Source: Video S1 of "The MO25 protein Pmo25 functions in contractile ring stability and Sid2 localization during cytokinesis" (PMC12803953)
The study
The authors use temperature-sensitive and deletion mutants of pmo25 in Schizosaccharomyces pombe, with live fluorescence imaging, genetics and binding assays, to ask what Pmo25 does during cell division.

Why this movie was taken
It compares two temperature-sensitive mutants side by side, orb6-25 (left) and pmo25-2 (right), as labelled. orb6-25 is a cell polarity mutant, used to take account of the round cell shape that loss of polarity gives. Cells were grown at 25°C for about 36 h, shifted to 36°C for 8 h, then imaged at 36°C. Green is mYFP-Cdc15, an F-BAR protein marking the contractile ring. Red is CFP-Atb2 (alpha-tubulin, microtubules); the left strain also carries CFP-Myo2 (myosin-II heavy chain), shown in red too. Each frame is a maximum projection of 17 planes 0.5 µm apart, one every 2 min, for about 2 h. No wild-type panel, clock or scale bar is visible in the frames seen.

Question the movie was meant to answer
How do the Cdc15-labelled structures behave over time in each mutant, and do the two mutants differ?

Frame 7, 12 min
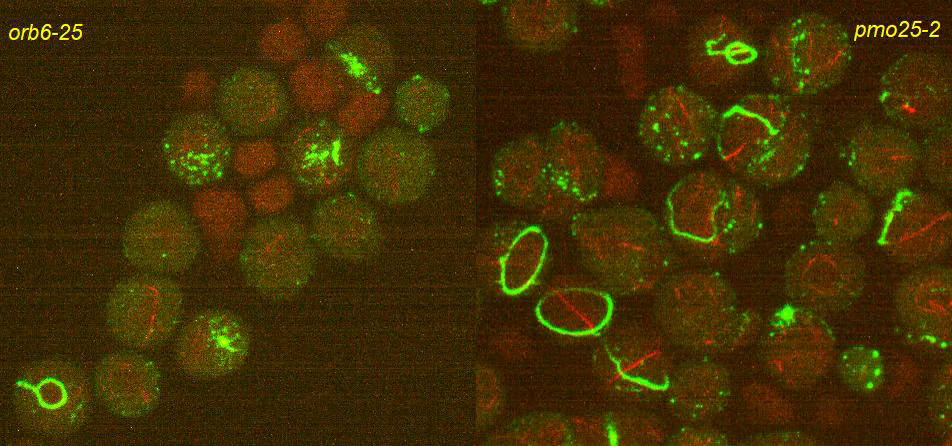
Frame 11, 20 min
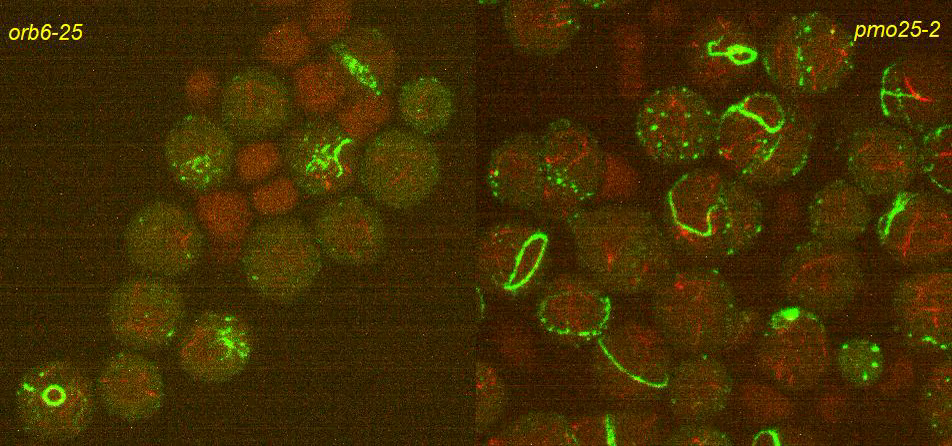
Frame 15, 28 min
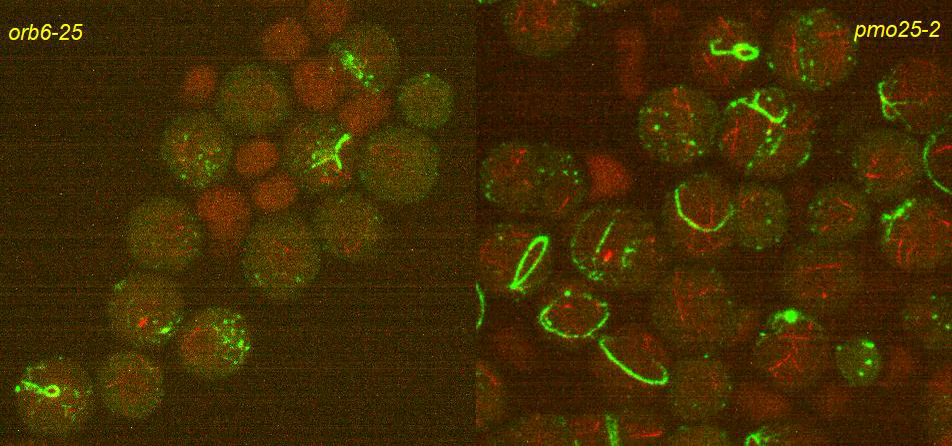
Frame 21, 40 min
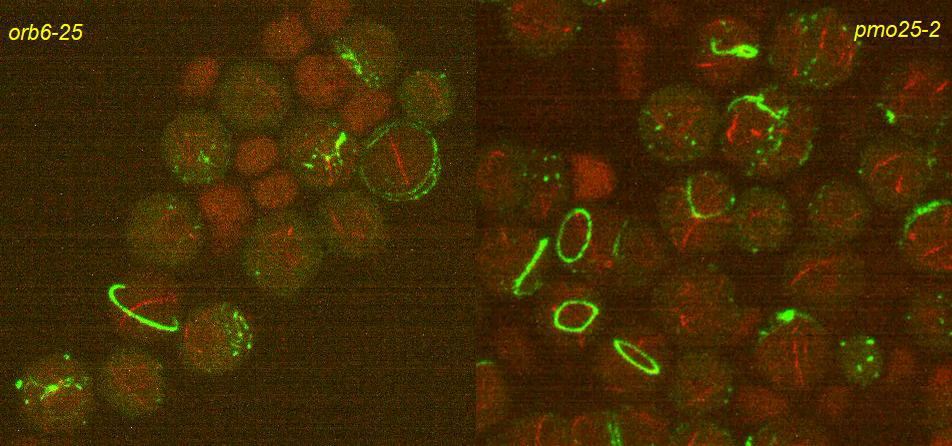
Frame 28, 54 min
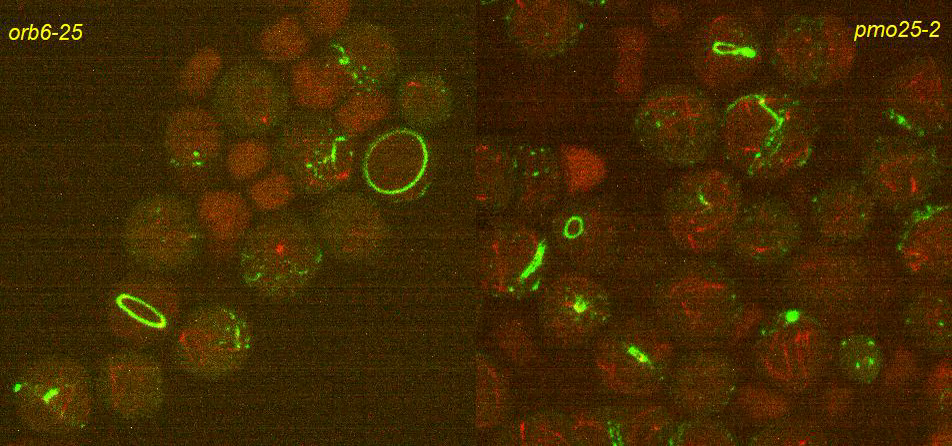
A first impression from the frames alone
A ring forms and closes beside the spindle, roughly parallel to it, instead of around it. Seen: Cdc15 gathers in strands on both sides of a bright spindle (26-30 min). The strands on one side join into a closed ellipse, and the strands on the other side fade by about 44 min. At 34-36 min the spindle lies along one limb, partly outside the ellipse, and nearly parallel to its long axis. The ring then constricts to a spot by about 58 min. Established: the ring normally encircles the spindle axis at a right angle, so a tilted ring should show the spindle crossing its short axis. Inference: the ring plane may be misplaced relative to the segregating nuclei, so a normal-looking closure could still leave both nuclei on one side. The notes count this ring as a success.

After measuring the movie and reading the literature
Yeast division ring starts beside its spindle
In one round mutant yeast cell the division ring first appears beside the chromosome-separating spindle, but a few minutes later one end of the spindle lies within the ring's outline and the other outside it, and spindles turn in the comparison strain too, so the flat movie does not show that the nuclei failed to be shared.

The two tests that would decide this, the original z-stack and a count of nuclei per daughter, cannot be run on a projected movie without a nuclear marker. Whether the ring parted the nuclei is therefore open.

Fission yeast normally builds its contractile ring at a right angle to the spindle, so that closure separates two nuclei. The first reader saw one pmo25-2 cell in which the ring seemed to form beside the spindle, nearly parallel to it.

The early part is real. Cdc15 strands gather around a short spindle at 24-30 min and the left set closes by 32 min. The spindle then lies on or outside the right limb, 12-20 degrees from the ring's long axis at 32-34 min, and about 60-84 degrees from the ring normal whichever tilt or length is tried. The ring constricts to a spot.

The reading stops too early. Traced by hand, the spindle's projected length grows from 34 to 65 px by 38 min, and it reaches 48 degrees from the ring's long axis at 40 min. Its upper end moves inside the outline and its lower end further out. Red along this line exceeds parallel lines, narrowly at 40 min. Against this, an automatic mask kept only the bright lower part and did not recover the swing. An oblique spindle threading a tilted ring would look like this, but so could one passing above or below a limb.

Turning spindles are ordinary here. With one automatic rule, 7 of 10 other ring-forming cells turned by at least 20 degrees in projection: 4 of 5 orb6-25 and 3 of 5 pmo25-2, some of them bending. An early spindle to one side of its ring was seen by eye in 3 of 11 cells, including one orb6-25 cell and one clipped cell. These counts give no support for a pmo25-specific defect.

The fading right strand lies where a boundary with a separate round body appears from 40 min. It may belong to a neighbour or an older division face.

The paper plots ring instability in Figure 1C and nuclei and septa after 2 h in Figure S1, but I found no spindle-ring angle. The four other movies opened cannot test it. The nearest opened paper found spindle and ring axes unrelated, from parallel to perpendicular, in 20 spheroplasts lacking positioning cues. What remains new is one walled example with a hand-traced turn after the ring had closed. Its cause and its consequence for the nuclei are untested.

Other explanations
1. The ring plane misses one pole and both nuclei end on one side: about 15%. For: the spindle is wholly on or outside the near limb at 32 min, and the lower pole stays outside. Against: the traced upper pole enters the outline from 34 min. Not excluded; no nuclear or membrane marker, and the products overlap and dim.
2. Two overlapping or already separate cells read as one: about 15% as the main explanation, more likely for the right strand alone. For: boundary at x~620 from 40 min, small red filaments in the right body while the spindle persists. Against: no boundary before 24 min, and the strand forms in step with the ring.
3. Drift, repeated frames or colour bleed: rejected.

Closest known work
Nearest, opened: PMC5863765 (passages). In mid1-18 tea1-delta spheroplasts there was no relationship between anaphase spindle and ring axes, from parallel to perpendicular (n = 20). Same: round S. pombe cells with spindle and ring at any angle. Differs: wall-less cells without positioning cues; here a walled pmo25-2 cell whose ring closes. It cites Sipiczki et al. 2000, random orientation of septa in spherical cells (title only). What is left as new: one walled example, plus a hand-traced turn of the spindle after ring closure.
PMC12132425 (passages opened): preprint of the source, same ring-stability claims.
PMC10914512 (passages opened): microtubule changes in MOR mutants; no spindle-ring angle in the passages read.
PMC7814194 (abstract only): nucleus displaced by actin in mitotic arrest and moved further by ring constriction; different cause.

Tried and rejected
Scoring nuclei or microtubules in each daughter after closure: bodies overlap and fade. Calling the fading right body lysed: gradual dimming, movement out of the imaged depth not excluded. Loose-mask ellipse fits before 42 min mixed ring and right strands, replaced by boxed fits. The orb6-25 frame 45 ellipse covered part of a dim ring and is not used. First comparison crops missed parts of cells A and D and were redone. pmo25-2 cell p4 visibly turns between frames 38 and 39 but fell just below the size rule and is not counted as turning. No pixel size was recovered.

